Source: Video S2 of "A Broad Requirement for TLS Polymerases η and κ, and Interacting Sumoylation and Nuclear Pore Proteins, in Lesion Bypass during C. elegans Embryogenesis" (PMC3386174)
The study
The authors use C. elegans mutants lacking the TLS polymerases POLH-1 (Polη) or POLK-1 (Polκ), enzymes that can copy across damaged DNA, and test how the animals cope with DNA-damaging treatments at different stages of development.

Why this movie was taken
It is part of a test of the timing of the first embryonic division. It shows one polk-1(lf29) mutant embryo from a worm exposed for 24 h to the DNA-methylating agent MMS; a companion movie shows a polk-1(lf29) embryo with no MMS exposure mentioned. Single panel, greyscale transmitted light (looks like DIC), no fluorescent marker described. The file has 51 frames. The frame interval and MMS dose for this movie are not given. A clock is printed at top left, starting at 00:00:00.000, but it reads negative in the last frame and cannot be trusted for elapsed time. No scale bar is visible in the frames supplied.

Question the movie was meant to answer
How does the first embryonic division proceed in a polk-1 embryo after MMS exposure?

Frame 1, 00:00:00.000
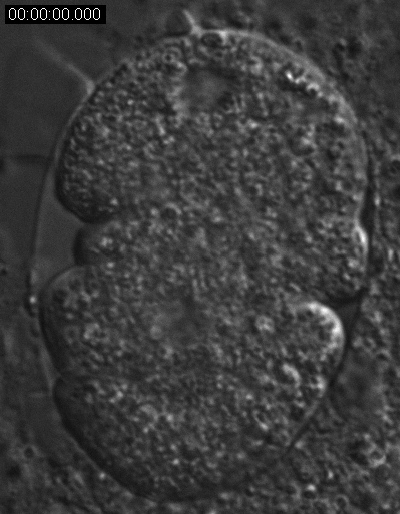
This is a one-cell *C. elegans* embryo inside its eggshell, its cytoplasm packed with yolk granules that exclude from nuclei and give the contrast. Normally the sperm-derived centrosomes polarise the zygote: actomyosin draws toward the future anterior, the posterior cortex smooths, and a transient pseudocleavage furrow forms. Meanwhile the maternal and paternal pronuclei replicate their DNA, then meet, and an off-centre spindle divides the cell into a larger AB and a smaller P1.

MMS methylates bases, and lesions such as 3-methyladenine can stall replicative polymerases. POLK-1 is a candidate for copying past them. From other work, early embryos largely silence the replication checkpoint in response to such damage, keeping division on schedule, so the test is whether losing POLK-1 lets damage delay the first mitosis.

Here the cortex is strongly contractile: several deep infoldings indent both flanks, yet granular cytoplasm runs uninterrupted between them, so this is ruffling and pseudocleavage rather than cytokinesis. A granule-free area near one pole is probably a pronucleus. The cortex around it is smoother, which suggests the posterior end and the paternal pronucleus, though one frame cannot settle polarity. A fainter clearing deeper in the cell could be the other pronucleus, out of focus. Nothing yet indicates a delay.

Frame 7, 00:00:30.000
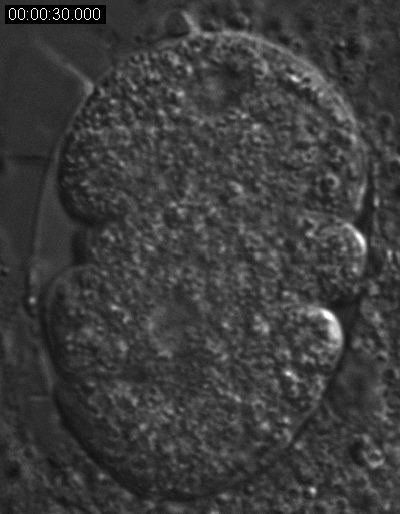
The cortex is still actively contracting, and it makes a new infolding on one flank between the deep fold already there and the pole with the pronucleus. A slight notch there deepens steadily, pinching the membrane between the two folds into a rounded lobe, while the older folds largely persist. In other zygotes, pulses of RhoA activity gather non-muscle myosin II (NMY-2) into foci that pull the actin cortex inward for tens of seconds. That probably drives this fold too, as part of the flow that carries anterior PAR proteins away from the sperm-derived centrosomes. Granular cytoplasm still runs across the cell, so this is not cytokinesis.

The likely pronucleus stays clear and near its pole, and the deeper clearing has not visibly approached it, so migration has barely begun at best. Both ends of the cell look fairly smooth, so the earlier posterior assignment remains weak. The contractile machinery evidently works after MMS, but this says nothing yet about replication or timing.

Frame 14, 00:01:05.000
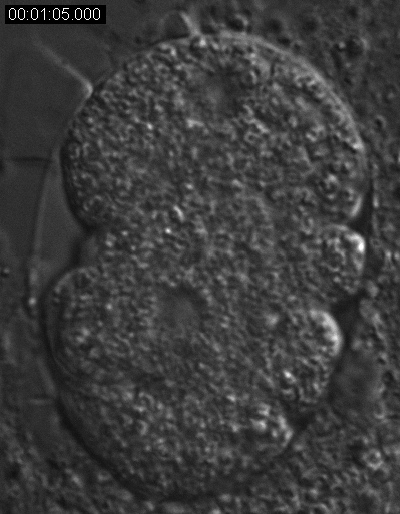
The cortex now folds further toward the end opposite the likely pronucleus, so contractility is spreading or shifting that way. A stretch of flank that was smooth beyond the lowest lobe buckles inward within about half a minute by the clock, forming another rounded lobe, while the neighbouring notches persist. The pole beside the likely pronucleus stays smooth. This asymmetry strengthens the posterior assignment for that pole: in other zygotes, sperm centrosomes locally quiet actomyosin while the anterior cortex keeps ruffling. Pulsed myosin probably drives the new fold, which remains shallow and does not cross the cytoplasm.

The deeper clearing becomes a darker, better-defined disc, which makes a second pronucleus, probably maternal, more convincing. It barely shifts within the cell, so the sharpening may reflect movement through the focal plane rather than migration toward its partner. The two pronuclei are still far apart, before meeting, and replication itself cannot be seen here, so any MMS effect on timing remains open.

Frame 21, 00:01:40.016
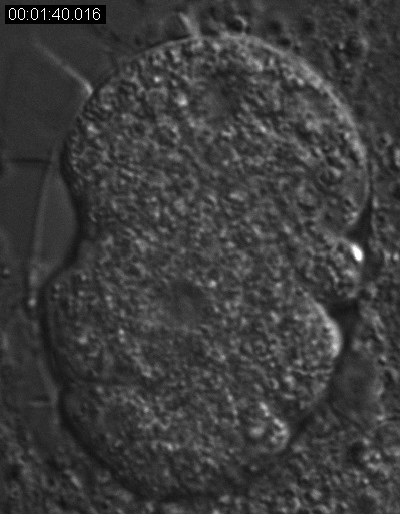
The cortex is remodelling its folds rather than just adding more. The newest anterior fold becomes shallower without disappearing: its gap is widest near the start of this interval, then narrows while the lobe beyond it remains. A partial release within about half a minute fits short-lived myosin pulses; in other zygotes RhoA and myosin pulse with a period near 30 seconds [PMC5354522]. On the opposite flank a small notch near the same end holds throughout, and a line running from it into the cell becomes more distinct. It is probably the same fold continuing around the cell above or below the focal plane.

Nearer mid-cell, one flank's sharp notch broadens into a shallow concavity, while the two deep folds opposite persist and the small lobe between them narrows. The cortex therefore keeps a waist, probably the pseudocleavage constriction, with granular cytoplasm still continuous through it. The intense spot on that lobe may be its steep edge refracting light or a small extracellular body, such as a polar body; it cannot be identified here.

The two probable pronuclei stay widely separated, so the zygote remains before pronuclear meeting. Without a known start of the cycle, this pause does not show an MMS delay.

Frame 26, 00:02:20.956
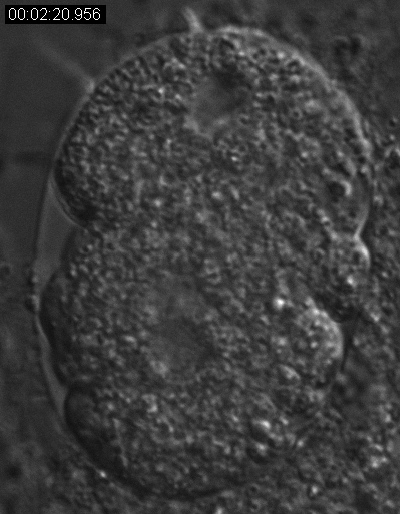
The zygote is still before pronuclear meeting, with a strongly ruffled cortex, but much of the apparent change coincides with a 26-second clock jump and probably a refocus, so motion and depth are hard to separate. For the first 15 seconds the folds barely change. After the jump, the broad mid-cell concavity appears as a sharper cleft, and its flanking lobes lie closer to the eggshell. Myosin may have tightened this waist, though a different optical section could look similar; cytoplasm still crosses it, so this remains pseudocleavage-like.

The pronucleus near the presumed posterior pole now excludes granules from a larger, clearer area. It may be swelling with nuclear import, but better focus could suffice. The other clearing is broader, with a darker part farther from its partner, so there is no approach; whether it contains more than one nucleus is unclear.

The intense spot on the lobe fades, which favours edge refraction over a distinct body. Neither replication nor an MMS delay can be judged.

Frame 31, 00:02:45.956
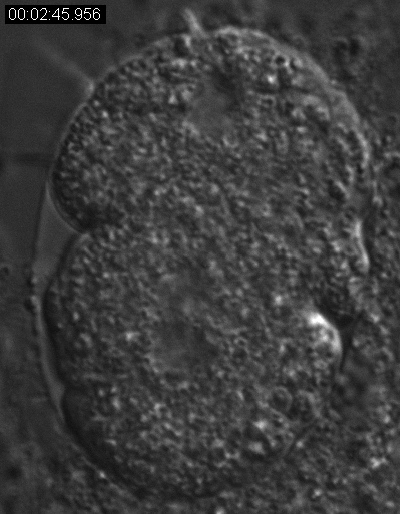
The zygote is relaxing some cortical folds while keeping its waist, so contraction is becoming concentrated in fewer places. Over about 25 seconds by the clock, the sharp notch on the posterior side of the small lobe gradually opens and the lobe flattens, probably as local myosin activity falls. The deep cleft beside it persists. On the opposite flank, the main cleft also holds while the cortex just anterior to it rounds into a smoother bulge. This more two-lobed outline fits a pseudocleavage furrow, since granular cytoplasm still bridges the waist and no spindle is evident.

Yolk in the core of the cell drifts toward the presumed posterior pole, while the surroundings stay still. Such inward streaming is expected as the return of a cortical flow running the other way, so it strengthens the polarity assignment and suggests that the polarising flow is working. Near that pole a granule-poor band widens along one flank. Cortical flow may be displacing yolk there, but the membrane drawing away from the eggshell or a focal drift could look alike.

The posterior pronucleus is only slightly larger in outline and its edge is less distinct, so swelling remains unproven. The anterior clearing remains patchy; the pronuclei have not begun a clear approach, and this short interval cannot reveal an MMS delay.

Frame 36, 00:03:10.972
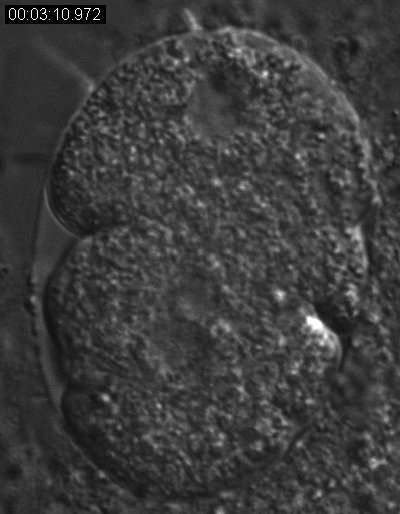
The zygote keeps its mid-cell constriction, and the folds around it change little over 25 seconds. The small notch toward the presumed anterior end, on the main-cleft flank, keeps its sharp angle and depth, so no new contraction shows there. The main cleft keeps its depth but shifts slightly toward the anterior, and granular cytoplasm still crosses the cell. A furrow that creeps this way beside a smooth posterior pole fits an expanding quiet posterior cortex, as when myosin is cleared from around the sperm-derived centrosomes, and so supports the polarity assignment.

The granule-poor band along the posterior flank thins as yolk comes to lie nearer the cell edge. This argues against lasting yolk clearance; the cortex settling outward or a focal drift is more likely.

The posterior pronucleus becomes slightly larger in outline and sits a little further from its pole. Nuclear import may be swelling it, but a change in depth is an equally good explanation. The anterior clearing grows fainter and does not approach, so the embryo remains before pronuclear meeting, with any delay unresolved.

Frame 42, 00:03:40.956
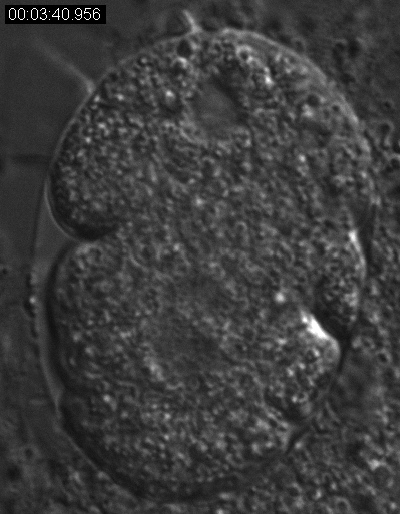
The zygote starts to contract again near its presumed anterior end while holding the waist. On the flank of the small lobe, close to where an earlier fold had released, a granule-free pocket appears under the cortex and the gap beside the eggshell widens over these 30 seconds. A returning myosin pulse is the likely cause. On the opposite flank the small anterior notch persists, and the main cleft keeps its depth while creeping further toward the anterior. The waist therefore behaves as a longer-lived structure than the pulsed folds, as expected of a pseudocleavage furrow.

The small lobe fills with yolk granules and rounds toward its neighbour, narrowing the open gap of the deep cleft. Pressure from contraction elsewhere probably pushes cytoplasm into this softer lobe, though the cleft wall tilting through focus could contribute. Granular cytoplasm still bridges the waist, so this is not cytokinesis.

The posterior pronucleus has a somewhat smaller outline, so its earlier enlargement was probably a depth effect, not steady swelling. The anterior clearing stays faint and distant. The pronuclei have not begun a clear approach, and an MMS delay remains undecided.

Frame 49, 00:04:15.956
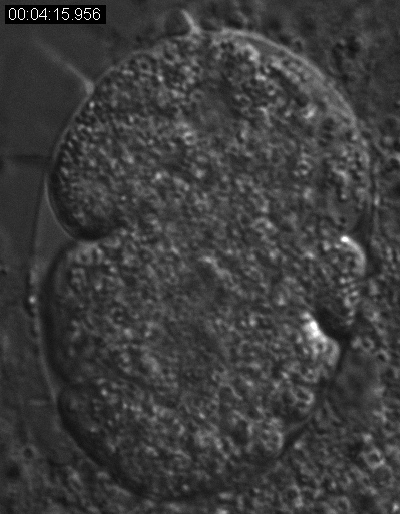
The zygote's cortex contracts again beside the small lobe, on its posterior side, where a notch had relaxed earlier. Over 35 seconds by the clock, the lobe's posterior edge rounds up and curls inward until it stands between two clefts. A fresh myosin pulse probably drives this. Its return near an earlier fold suggests that the waist region stays prone to contraction even as individual pulses fade. A small granule-poor patch appears just posterior to the notch, perhaps cytoplasm from which the folding cortex has displaced yolk.

Further toward the anterior on the same flank, the recently renewed fold becomes a clear notch with rounded cortex on both sides. On the opposite flank the main cleft and the small anterior notch simply persist. Contraction is thus anterior and at the waist, while the posterior pole stays smooth. Granular cytoplasm still crosses the waist, so the cell is not dividing.

The posterior pronucleus gradually becomes dimmer and more covered by granules without leaving its end of the cell, and the anterior clearing fades too. Both probably lie further out of focus; this is not evidence of nuclear envelope breakdown. The pronuclei have not visibly met, so any MMS effect on timing remains unresolved.

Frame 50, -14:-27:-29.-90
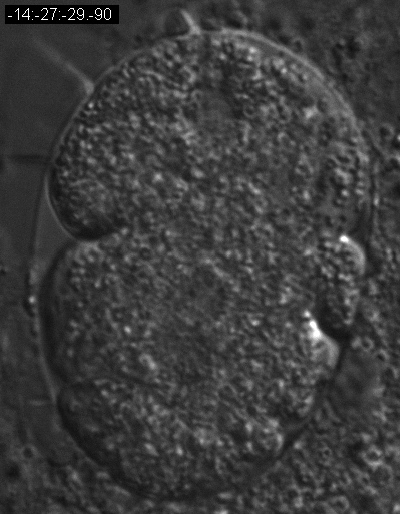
The zygote ends the movie still in its contractile, one-cell state. The main cleft, the two clefts around the small lobe and the anterior notches all hold almost the same position and depth. The final clock reading is invalid, but the granules rearrange about as much as in one ordinary 5-second step, so this interval is probably short and the stable folds say little about persistence.

The posterior pronucleus remains a faint, partly granule-covered disc and does not regain its earlier clarity. Continued drift out of focus is the simplest explanation; a breaking nuclear envelope cannot be excluded from one faint disc, but nothing else suggests mitosis. The anterior clearing is also faint and distant.

Across the movie this pronucleus has moved about 4-5% of the egg's length away from its pole, and the main cleft has shifted by a similar amount in the same direction. The posterior part of the cell has therefore enlarged, and the pronucleus has not clearly advanced relative to the waist. No pronuclear meeting, spindle or cytokinesis appears anywhere. Contractility and probably polarisation persist in this *polk-1* embryo after MMS, but without a reliable cycle start or a visible division the movie cannot by itself establish delayed or normal timing.

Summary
The *C. elegans* zygote is still in its first cell cycle, probably in the pseudocleavage phase. At this stage cortical actomyosin ruffles the anterior and pinches a temporary waist while the sperm and egg pronuclei remain apart; in wild type that furrow relaxes as the pronuclei meet [PMC2323969]. At 00:00 the cortex already has infoldings on both flanks. By 01:05 two further folds have formed on one flank, while the pole beside the probable paternal pronucleus is smooth, which suggests it is posterior. Several folds then deepen and release within tens of seconds, probably through myosin pulses, while a small anterior notch on the main-cleft flank lasts throughout. On that flank, two mid-cell notches at 00:00 give way to a broad concavity by 01:40 and a single cleft after the recording gap, seen at 02:20. Yolk in the core streams toward the posterior while the waist creeps toward the anterior, as expected of a polarising flow. From about 03:20 an anterior fold returns, and by 04:15 a cleft has re-formed beside the small lobe. Granular cytoplasm always crosses the waist, and the probable pronuclei never meet. Changes in nuclear clarity mostly track focus.

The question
The movie does not show how the first division proceeds, because it ends before pronuclear meeting, spindle assembly or cytokinesis. It shows that this *polk-1* zygote ruffles, streams and holds a pseudocleavage-like waist after MMS. The unexposed companion starts later in the cycle: its cortex is nearly smooth, its pronuclei meet by about 00:35-00:40, and its cleavage furrow cuts in near 06:45. Its maternal pronucleus starts at a similar position along the egg to the anterior clearing here, yet crosses the gap in about half a minute, while here there is no clear approach in more than four minutes. That could be a delay or simply an earlier stage, which the strong ruffling and smaller pronuclei favour. In other work, replication stress from hydroxyurea lengthened the time from pronuclear meeting to nuclear envelope breakdown but not pronuclear migration [PMC5058509]. If MMS acts alike, the stage recorded here is the wrong one for seeing a delay. Choosing needs a known cycle start, matched stages and several embryos. Replication and DNA damage are not visible here.

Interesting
1. One waist replaces two notches on one flank and then persists, while other folds turn over. Sustained myosin at the waist and brief pulses elsewhere could explain this. I am moderately sure of the change, less of the cause, since a refocus intervened. Imaging NMY-2::GFP with a membrane marker would test it.

2. The presumed maternal nucleus may be two bodies. Before the refocus one disc is sharp; afterwards a larger disc lies further anterior, with a fainter one near the first position. They could be two nuclei at different depths, perhaps from a meiotic fault, or one nucleus beside a yolk-free area. Confidence is low to moderate. Histone and nuclear-envelope markers in z-stacks, with and without MMS, would decide.

3. The probable paternal pronucleus moves away from its pole by about 4-5% of the egg's length, and the main cleft shifts about as far. I am fairly sure of the shift, since the surroundings barely move. An enlarging posterior domain carrying the pronucleus explains it as well as early centration does. Tracking centrosomes, histone and PAR-2 until the pronuclei meet would separate them and show whether MMS slows migration.

